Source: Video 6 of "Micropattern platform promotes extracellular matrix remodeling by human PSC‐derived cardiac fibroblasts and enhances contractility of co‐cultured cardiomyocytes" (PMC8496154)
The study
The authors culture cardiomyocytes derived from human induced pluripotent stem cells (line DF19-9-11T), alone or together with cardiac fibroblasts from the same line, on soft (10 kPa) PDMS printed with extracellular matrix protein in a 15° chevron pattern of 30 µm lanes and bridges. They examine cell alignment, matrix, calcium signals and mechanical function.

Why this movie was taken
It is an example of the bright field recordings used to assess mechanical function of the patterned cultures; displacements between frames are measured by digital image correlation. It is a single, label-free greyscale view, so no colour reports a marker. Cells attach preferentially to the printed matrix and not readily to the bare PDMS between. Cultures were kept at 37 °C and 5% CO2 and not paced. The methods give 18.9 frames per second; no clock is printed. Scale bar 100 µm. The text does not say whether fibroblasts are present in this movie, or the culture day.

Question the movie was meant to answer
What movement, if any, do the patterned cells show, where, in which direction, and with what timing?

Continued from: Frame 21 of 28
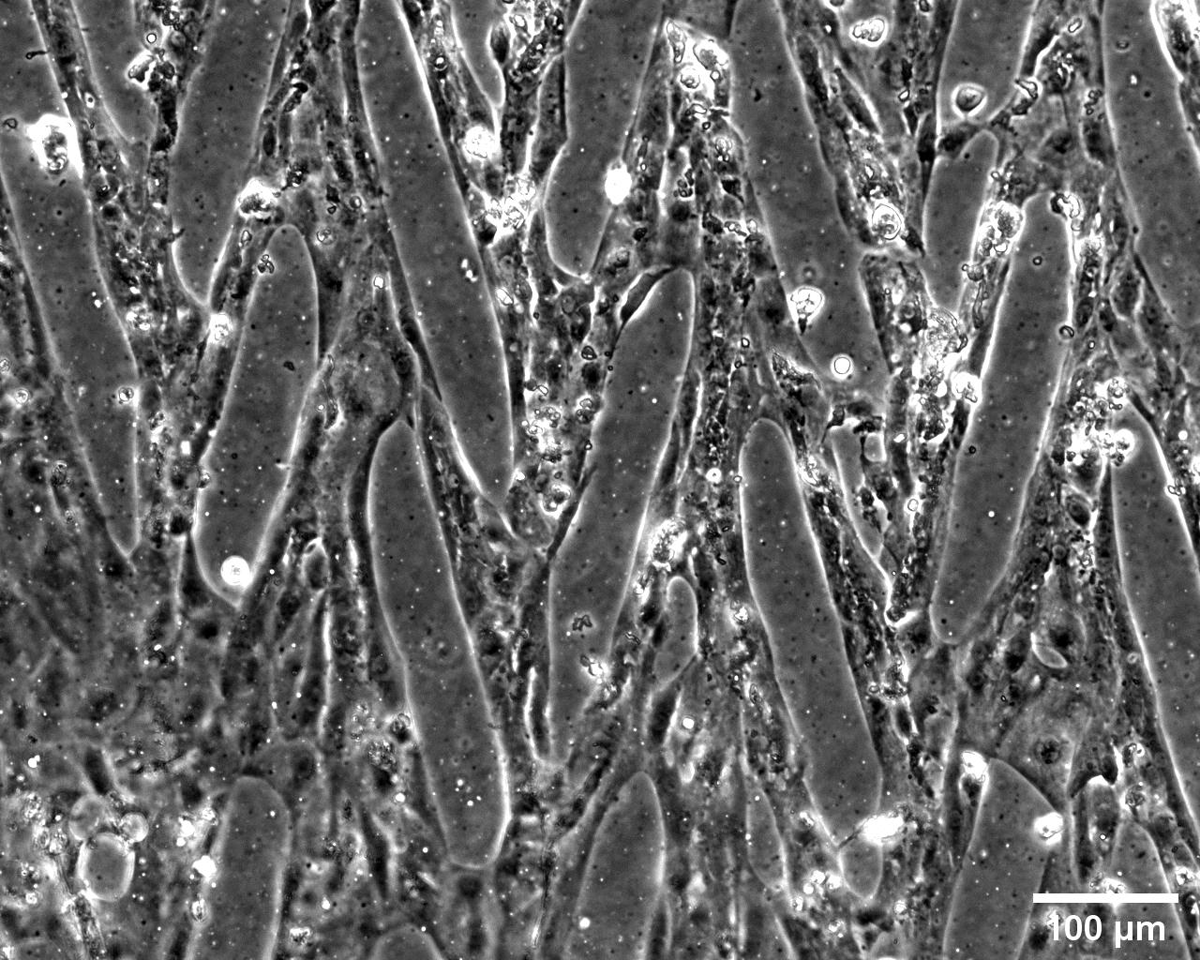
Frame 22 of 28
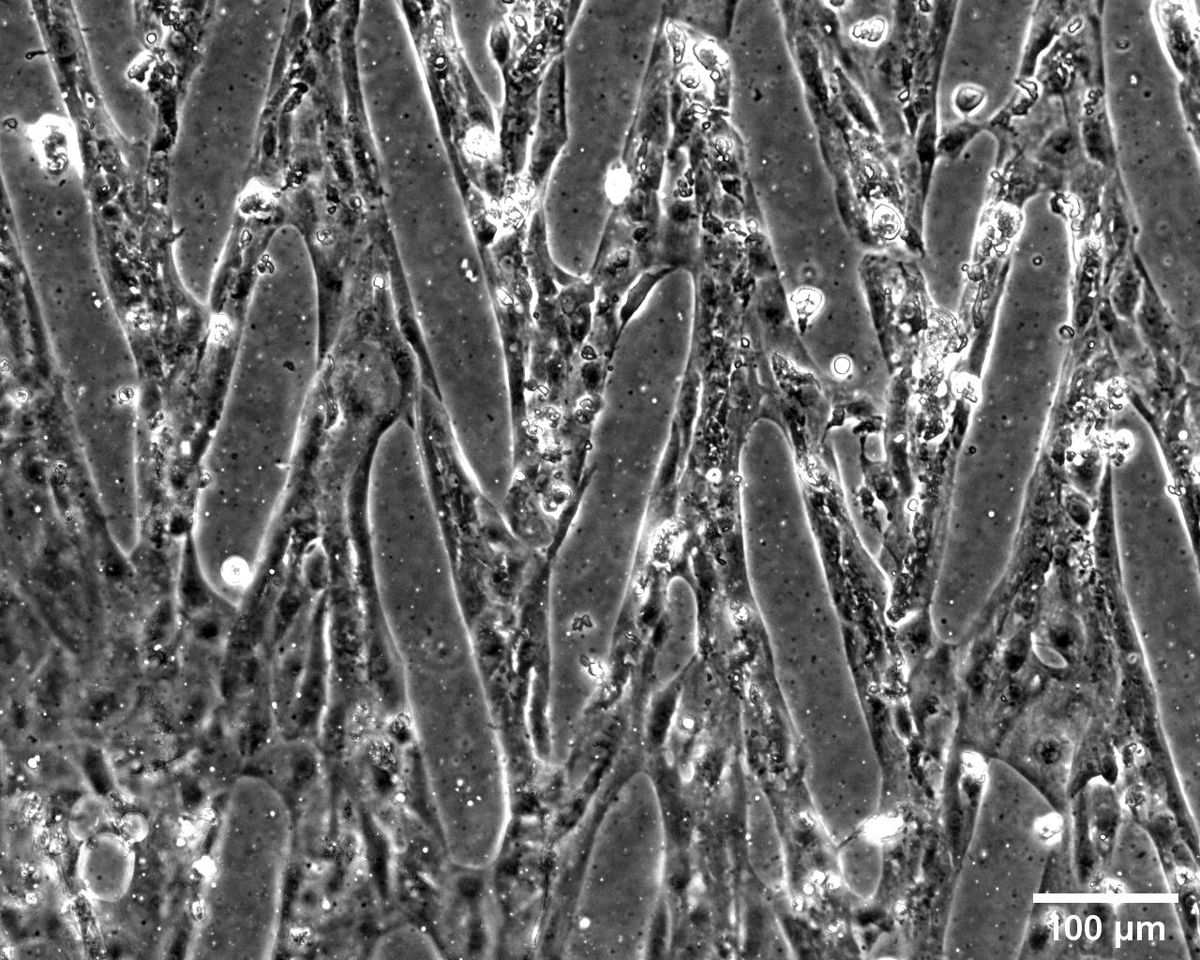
The tissue stays near rest, and no new beat begins. The soft, dark bodies and streaks deep in the lower-left sheet look slightly different in contrast, but the cells there have not moved by a detectable amount; overall image brightness rises a little in this frame, which is enough to alter their look. The slow tail of the earlier relaxation may continue everywhere, but any movement in a single interval is too small to resolve.

If the frames are consecutive, this is about 0.85 s after the last still frame before the beat. The myocytes are probably in the quiet phase after relaxation, with calcium low and the membrane back near its resting potential. Recovery of sodium and calcium channels and refilling of the sarcoplasmic reticulum would be taking place at this stage, although nothing here reports them.

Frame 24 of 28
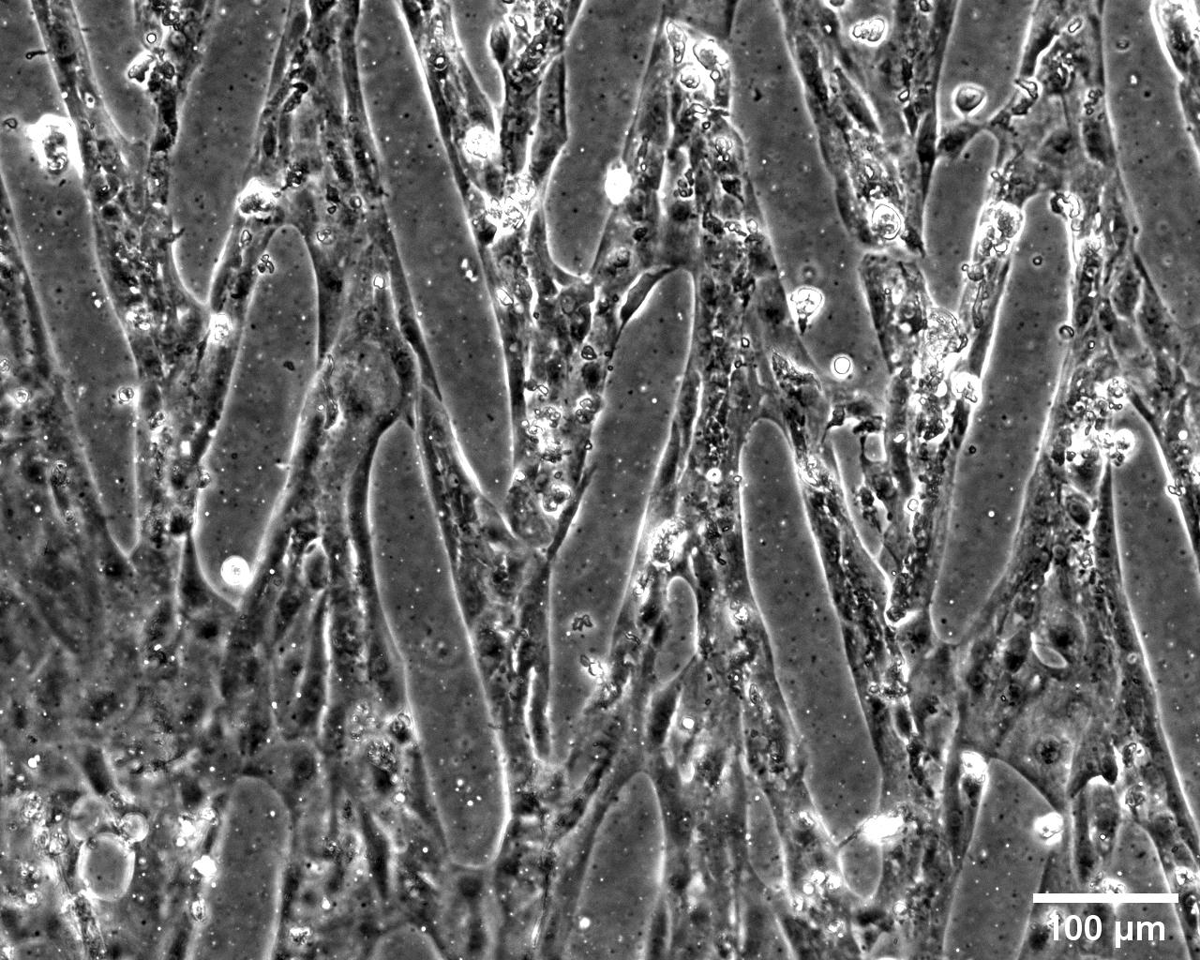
The tissue rests. In the upper-right lanes, the cells bridging the narrow end of the bare island, the dark cells around the small gap and the clumps where lanes converge keep their positions through frames 23 and 24. The lower-left sheet is equally still. Cells lie within about an eighth of the peak displacement from where they began.

If the frames are consecutive, the tissue has been nearly relaxed for about 160 to 210 ms. Such a pause is short for unpaced cells: single stem-cell-derived cardiomyocytes stayed relaxed for about 0.4 to 4 s between beats [PMC3984432]. Their membranes probably remain below the threshold for an action potential. Because the same cells have just beaten together, this stillness is a rest between beats and not an inability to contract, although cells that were only pulled passively would look the same.

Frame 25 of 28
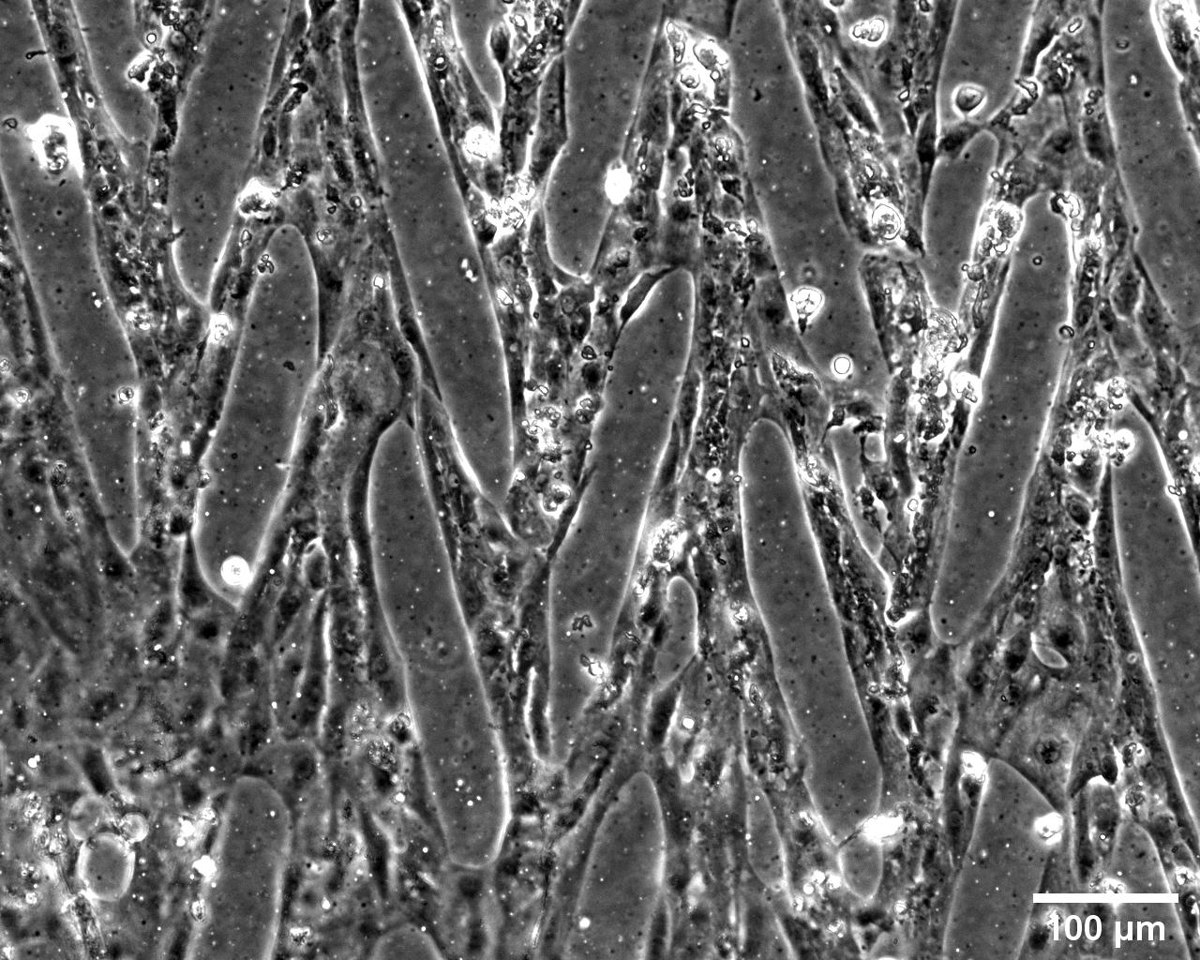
The tissue remains at rest, and the cells in the lower-left sheet are not starting to shorten again. Their streaks and dark bodies look slightly reshaped, but they keep their positions to within the limit of detection, as do the island tip, its attached rounded cell and the lanes elsewhere. The image as a whole darkens a little in this frame, which explains the altered contrast without any movement.

If the frames are consecutive, this is about 1 s after the onset of the single beat. By the time a real contraction could be recognised here, cells in all lanes would be expected to move within about one frame of one another, as they did at the start of the beat. Calcium is probably still low and few crossbridges attached. The wait for the next spontaneous action potential cannot be predicted.

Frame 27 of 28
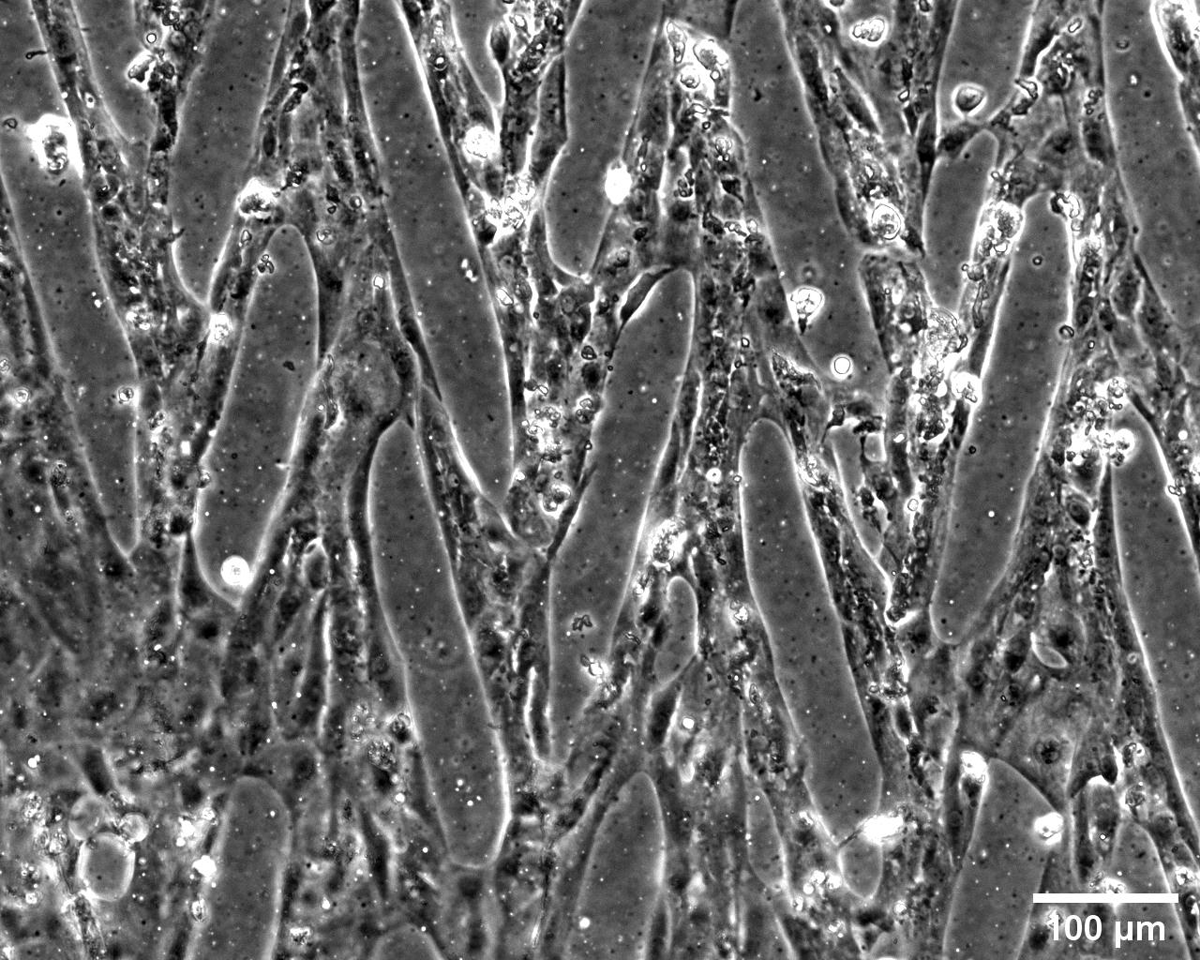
The tissue stays at rest through frames 26 and 27, with no shortening or relaxation that can be detected. In the upper-left lanes, the cells joining above the bare island tip, the broad flat cell at the neighbouring junction and the dark strand along its edge keep the positions they reached after relaxing. The lower-left sheet is equally still.

If the frames are consecutive, about 0.3 s have passed since relaxation was nearly complete, and more than 1.1 s since the beat began. The myocytes are probably waiting for the next spontaneous action potential, with cytosolic calcium low and few crossbridges attached. Slow spontaneous beating would include such a pause. Stillness alone cannot separate resting myocytes from any fibroblasts that the beat only carried along.

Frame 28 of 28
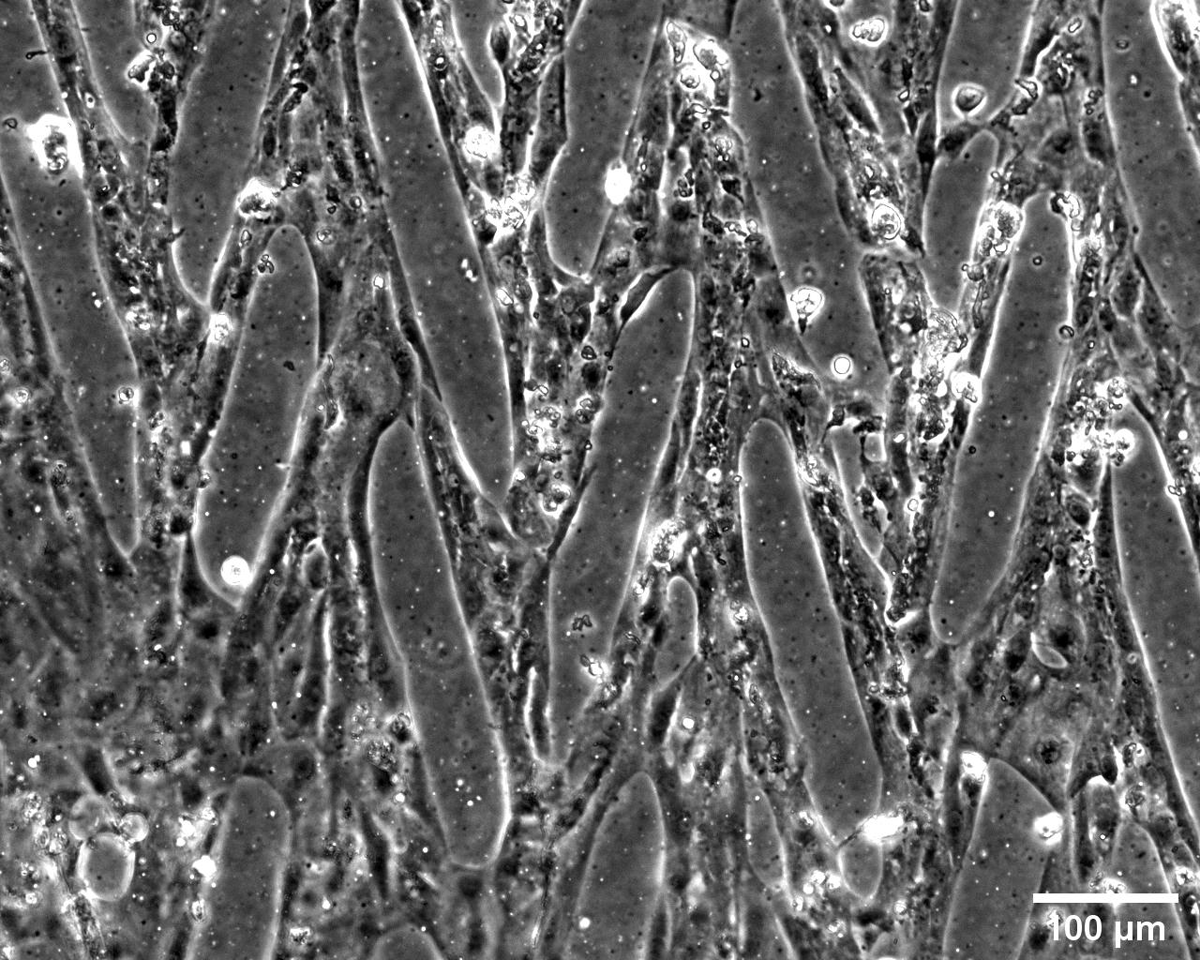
The tissue ends the recording relaxed. In the upper-right lanes, the cells bridging the narrow end of the bare island, the dark cells around the small gap and the attached clumps lie almost exactly where they began. Across the field, cells have returned to within about a tenth of the peak displacement, or less than 0.1 µm, which is close to the limit of detection.

The recording therefore contains one complete spontaneous beat: rest to frame 5, a rise over frames 6 to 10, a crest around frames 11 to 13, and a return that was mostly done by frame 20. If the frames are consecutive, at least 1.1 s have passed since this beat began without a second one, so this interval corresponds to fewer than about 55 beats per minute. Calcium is probably low and few crossbridges attached. Some cells may have contracted and others been carried passively, and movement alone cannot tell them apart.

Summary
Stem-cell-derived cardiomyocytes, possibly with fibroblasts, hold to the printed lanes as a joined tissue, so shortening in some cells can pull on neighbours and on the soft substrate. Times assume consecutive frames at 18.9 per second. The tissue makes one complete spontaneous beat. Cells are still in frames 1–5 and begin to move in frame 6 (about 0.26 s). They reach half of their displacement just after frame 7 and crest around frames 11–13 (0.53–0.63 s). They start back by frame 15, pass half-way between frames 17 and 18 (about 0.87 s), and have returned about four fifths of the way by frame 20 (1.0 s). They then stay near rest to frame 28, within about a tenth of the peak displacement. Calcium probably activated crossbridges during the rise, and calcium removal with elastic recoil let the cells relengthen. Calcium and force themselves were not visible.

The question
The patterned cells show a small, reversible contraction in lanes across the whole field, of similar size in all four quarters. At the crest the typical cell region has moved about 0.5 µm, about one in twenty has moved 1.6 µm or more, and a few spots exceed 2 µm. Larger movements lie mainly along the lanes, but neighbouring regions move in opposing directions and gather toward local points, so there is no single direction. Displacement stays above half of its peak for about 0.54 s. The rise (10–90%, about 0.18 s) is faster than the fall, which ends in a slow tail. All areas reach half-rise within about one frame of each other, so the field is activated nearly together and any travelling wave is not resolved. Centres of bare islands move less than 0.1 µm, which argues against drift. One beat gives no rate, but at least 1.1 s pass after its onset without another.

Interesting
The tissue stays within about 5% of its crest for roughly 0.2 s, whereas isolated stem-cell-derived cardiomyocytes paused for only 0 to 30 ms between contraction and relaxation [PMC3984432]. Slightly staggered peaks among joined cells, or a prolonged calcium signal, could flatten the crest. Confidence is low to moderate, because the frame interval is 53 ms and the definitions differ. Faster imaging with simultaneous calcium recording would test it.

Neighbouring regions pull in opposite directions along the lanes. Stronger or better anchored cells may act as local gathering points that draw weaker myocytes or passive fibroblasts toward them. Confidence is low, since displacement does not show which cells generate force. Troponin and vimentin staining of the same field, with traction maps, would separate these.

Bare PDMS beside moving cells barely shifts, so much of the visible deformation may occur within the cell layer and its matrix, with adhesions limiting transfer to the substrate. Confidence is low to moderate, as specks may not report motion beneath the lanes. Beads embedded under lanes and islands, on substrates of different stiffness, would test it.

